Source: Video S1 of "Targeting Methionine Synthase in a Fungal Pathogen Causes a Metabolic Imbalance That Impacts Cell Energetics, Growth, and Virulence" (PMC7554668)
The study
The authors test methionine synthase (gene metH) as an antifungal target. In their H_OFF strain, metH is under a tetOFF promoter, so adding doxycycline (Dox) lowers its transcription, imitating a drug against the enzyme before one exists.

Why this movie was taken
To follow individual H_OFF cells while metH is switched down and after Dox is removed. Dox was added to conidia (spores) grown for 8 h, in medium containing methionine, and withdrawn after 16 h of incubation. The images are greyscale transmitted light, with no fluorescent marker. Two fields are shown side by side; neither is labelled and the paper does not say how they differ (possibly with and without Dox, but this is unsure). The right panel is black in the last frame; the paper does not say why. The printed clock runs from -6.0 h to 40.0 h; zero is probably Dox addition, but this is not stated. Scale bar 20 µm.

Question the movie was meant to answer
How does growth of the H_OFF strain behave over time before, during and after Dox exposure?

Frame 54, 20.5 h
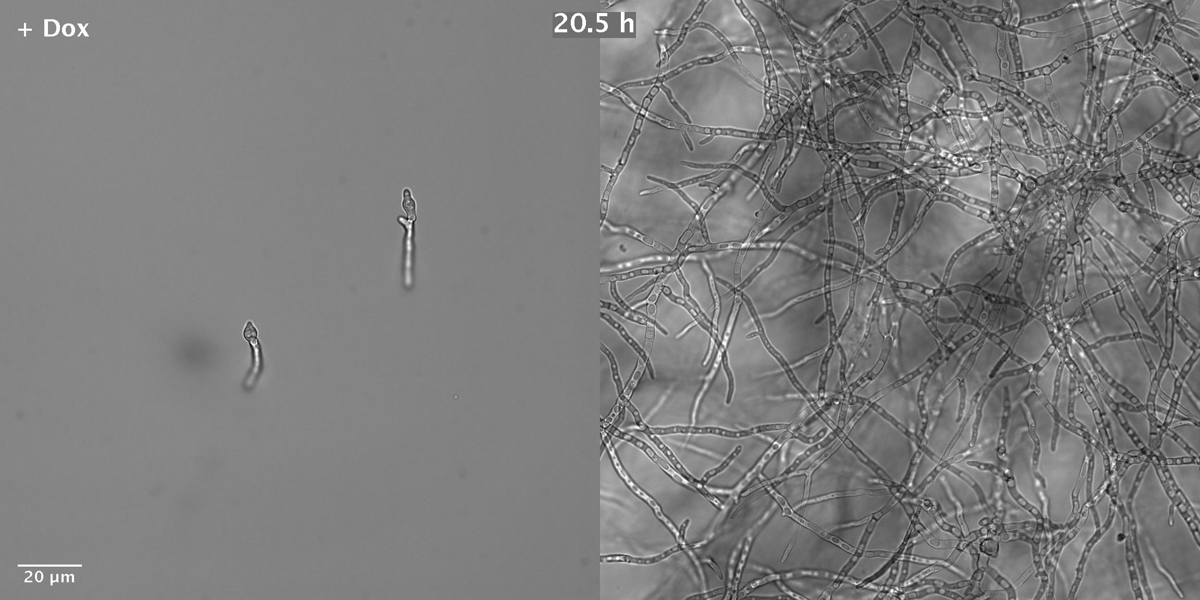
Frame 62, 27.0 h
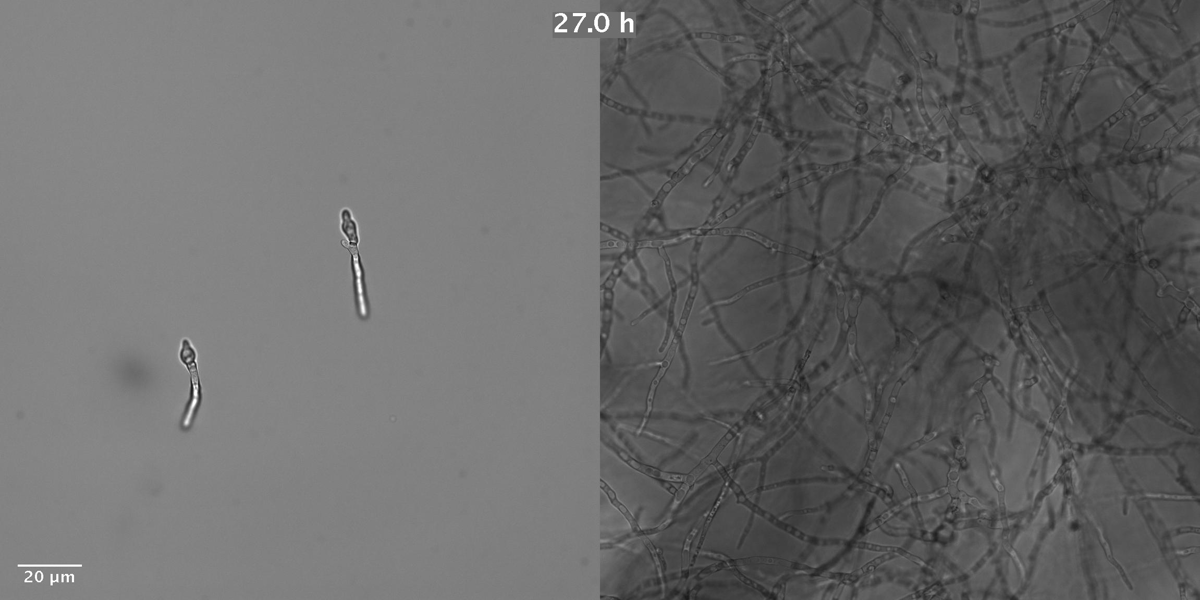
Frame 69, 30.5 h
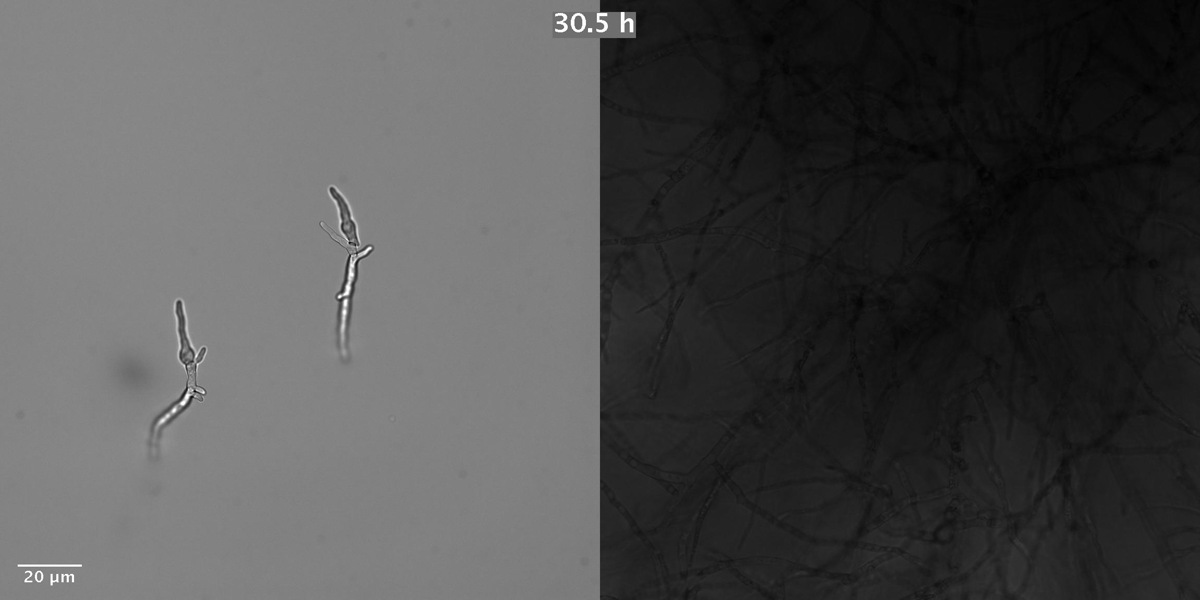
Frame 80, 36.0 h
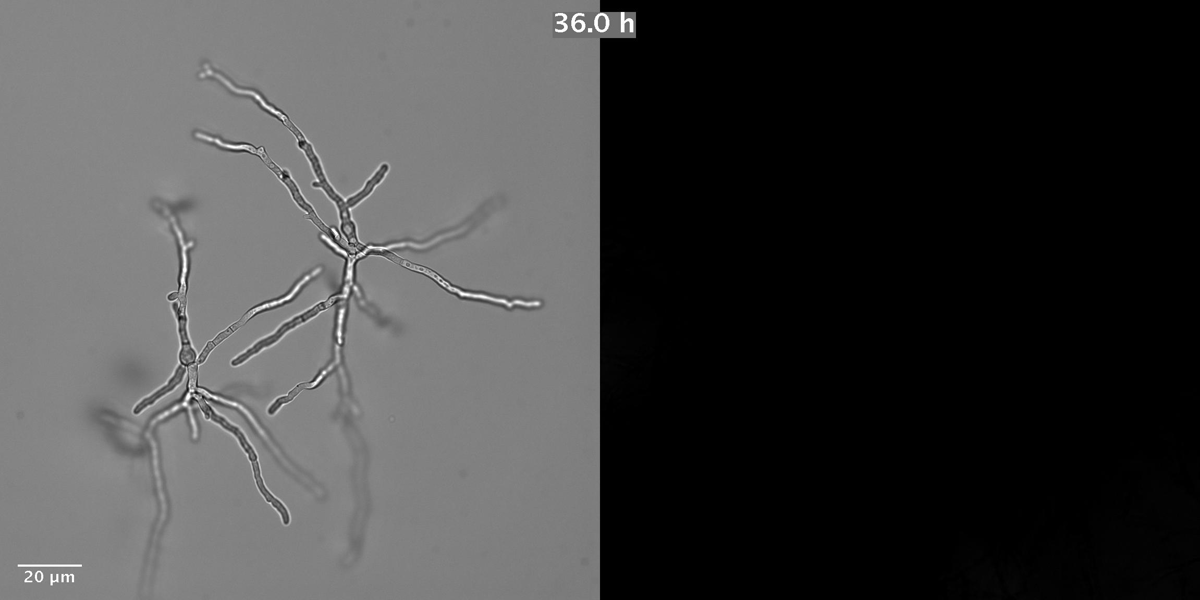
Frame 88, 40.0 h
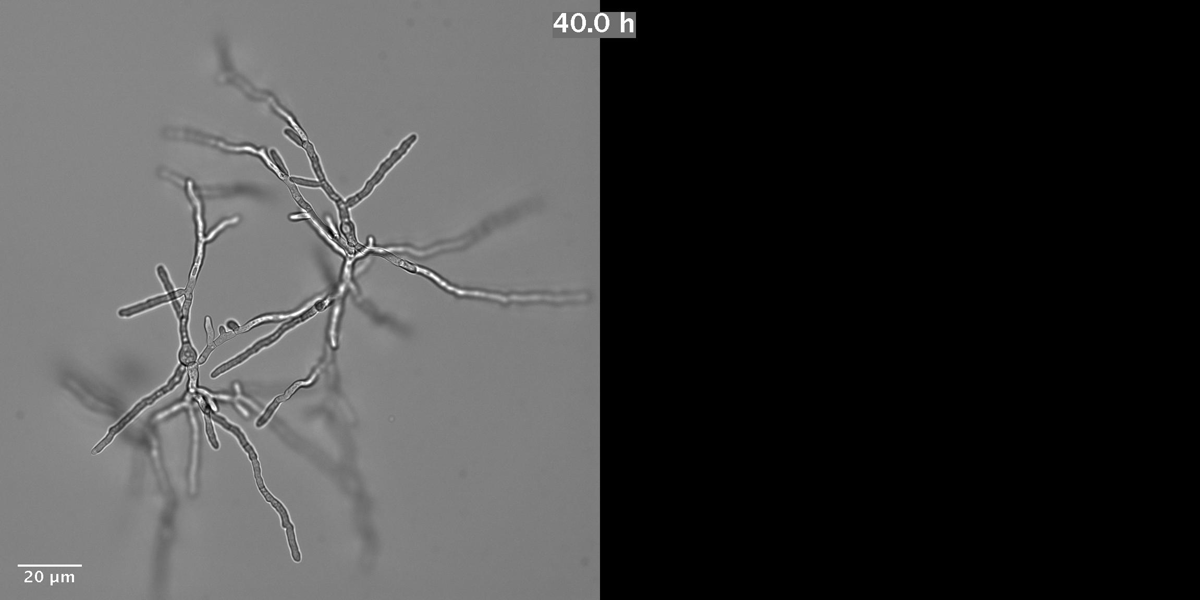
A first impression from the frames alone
Several leading tips in two separate colonies bend, blunt or split within about one hour. Seen: at 32.5 h the leaders are slender and fairly smooth. By 33.5 h the lower colony's leader has stopped with a split apex, and upper-colony hyphae show kinks or hooked, thicker ends. Growth never regains its peak. The notes report the split and one bend, but the near-coincidence across separate colonies suggests a shared trigger. Inference: this could be an environmental change (nutrient, oxygen, temperature or illumination) or an intrinsic overshoot started by synchronous release from Dox, with vesicle or wall supply faltering at all tips together. Established: loss of a single Spitzenkörper axis is associated with apical splitting in filamentous fungi. Few tips are resolved.

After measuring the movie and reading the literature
One fungal colony's tips all pause together
In one of two recovering mould colonies, all five measured growing tips slowed sharply in the same half hour and then most restarted, three or four of them bent or split, while the neighbouring colony kept growing.

What is missing comes first: this is one event, in one of two released colonies, sampled every 30 min, with no wild-type washout and no second washout movie. My automatic tracker missed the event it should have found, so its silence in the controls is discarded.

The first reader saw tips in two recovering H_OFF colonies bend, blunt or split within an hour and suspected a shared trigger. The shapes are there; the shared timing is not.

In the lower colony the northward leader is slender at 32.5 h, bends, and by 33.5 h has stopped with a forked apex. It was not alone: between 33.0 and 33.5 h, five of five measured tips slowed. Two nearly stopped (0.7 µm in half an hour, from 10.5 and 6.6), one fell from 7.1 to 1.7, and two fell by about 40%. A short sixth branch slowed by eye. The four tips still in plane then regained 5-9 µm per half hour. Segmented area dips too. Three tips besides the leader are bent or kinked near the pause point; one is not.

The upper colony did not pause: its six tips kept 0.73-1.05 of their neighbouring speed. Its bends are spread from about 32.5 h to 36 h. Yet it is close, with centres 64 µm apart and two tips only 14-16 µm apart. Brightness and framing were steady. A shared environmental change, or one overshoot clock, is therefore a poor explanation. A later slowdown, after 34.5 h, does affect both colonies and may be environmental.

Bending and splitting are ordinary: wild-type tips bend, and one forks in a T. Eight wild-type tips in two colonies, measured by hand in the same way, never fell below 0.77 of neighbouring speed in 19 comparisons.

The best reading, which is inference, is that one connected young mycelium briefly lost drive for tip extension. Which mechanism, and whether methionine synthase matters, is untested. A mechanical cause remains possible: the leader's fork resembles a head-on collision, and shafts swing in the next interval, though they were still during the slowing. Chance overlap is also possible, because two tips slowed only modestly.

The nearest published case is a laser-stressed hypha that stops and regrows from a new site. The source paper reports only arrest and resumption; Fig. 5D shows these colonies at two-hour steps. I found no report of an unprovoked colony-wide pause, but searched only openly licensed abstracts.

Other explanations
1. Environmental trigger shared by both colonies. Against: upper steps stay at 0.73-1.05 of neighbours; background flat. About 5% for 33-33.5 h; the slowdown of both after 34.5 h could well be environmental or due to growth out of plane.
2. Overshoot clock started by Dox release. For: both colonies restarted at about 29-30 h. Against: only 1 of 2 pauses. About 10%; wild-type washout is missing.
3. Mechanical event (a tip meets a surface, or the lower colony is jolted or lifts). For: A crosses focus, stops and forks like published head-on collisions; A and F shafts swing at 75-76. Against: shafts still at 74-75, when growth had already slowed; one tip's contact would not stop others. About 20% for the whole pause, 40% for A's split.
4. Growth along z looking short. Against: tips in several planes, F and G1 stay sharp, area dips. About 8%, more for the blurred tips S and G2.
5. Chance overlap of independent slowings. G2 and S slow only modestly. About 12%.
6. Local interaction of approaching tips F and H (14-16 µm apart). H does not slow and A, G1 are far away. About 3%.

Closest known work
Nearest: PMC9991499 (opened at matched passages): laser irradiation of a hypha stops growth briefly and a new polar site emerges from the tip after minutes. Same: arrest, then a re-sited apex. Differs: imposed stimulus; its title stresses local, decentralised signalling, which does not favour a colony-wide wave.
PMC6613077 (opened at passages): Neurospora tips meeting a wall head-on split in a T. Same: forked apex. Differs: single tips, obstacle present, no pause elsewhere.
PMC5519613 (opened at passages): cutting the 2nd compartment of A. niger stops 42% of hyphae, all with an open apical septum. Same: tips can stop through connected cytoplasm. Differs: laser damage; apical compartments described as self-sustaining.
PMC10522335 and PMC12704382 (opened at passages): stepwise or pulsed tip growth; far faster (17-30 s periods cited for Neurospora and A. nidulans), at single tips or fusing pairs.
PMC3365027 (abstract only): coronin mutant with distorted hyphae.
Recalled, not checked: cytoplasmic contraction preceding apical branching.
Left as new: only the unprovoked, simultaneous slowing of 5 of 5 tips in one colony. Bending and splitting are not new.

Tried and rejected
Automatic tip tracking in controls: failed its positive control by missing the lower-colony pause (ratios 0.12, 0.54, 0.92), because of mis-links; its negatives are discarded and replaced by manual wild-type tracking. Whole-frame registration as a measure of colony motion: locks on to static background. Turgor shrinkage: none beyond about 1 px in A, F, G1 at 74-75. Splitting as special to released H_OFF: rejected, a wild-type tip forks in a T at frames 31-33. No-Dox leader fork at frames 34-35: a branch at an earlier bend. Mitosis or wounding: two searches gave no matching report. My earlier 'about 50 µm away' was not measured; corrected to 64 µm between centres, nearest measured tips 14-16 µm.

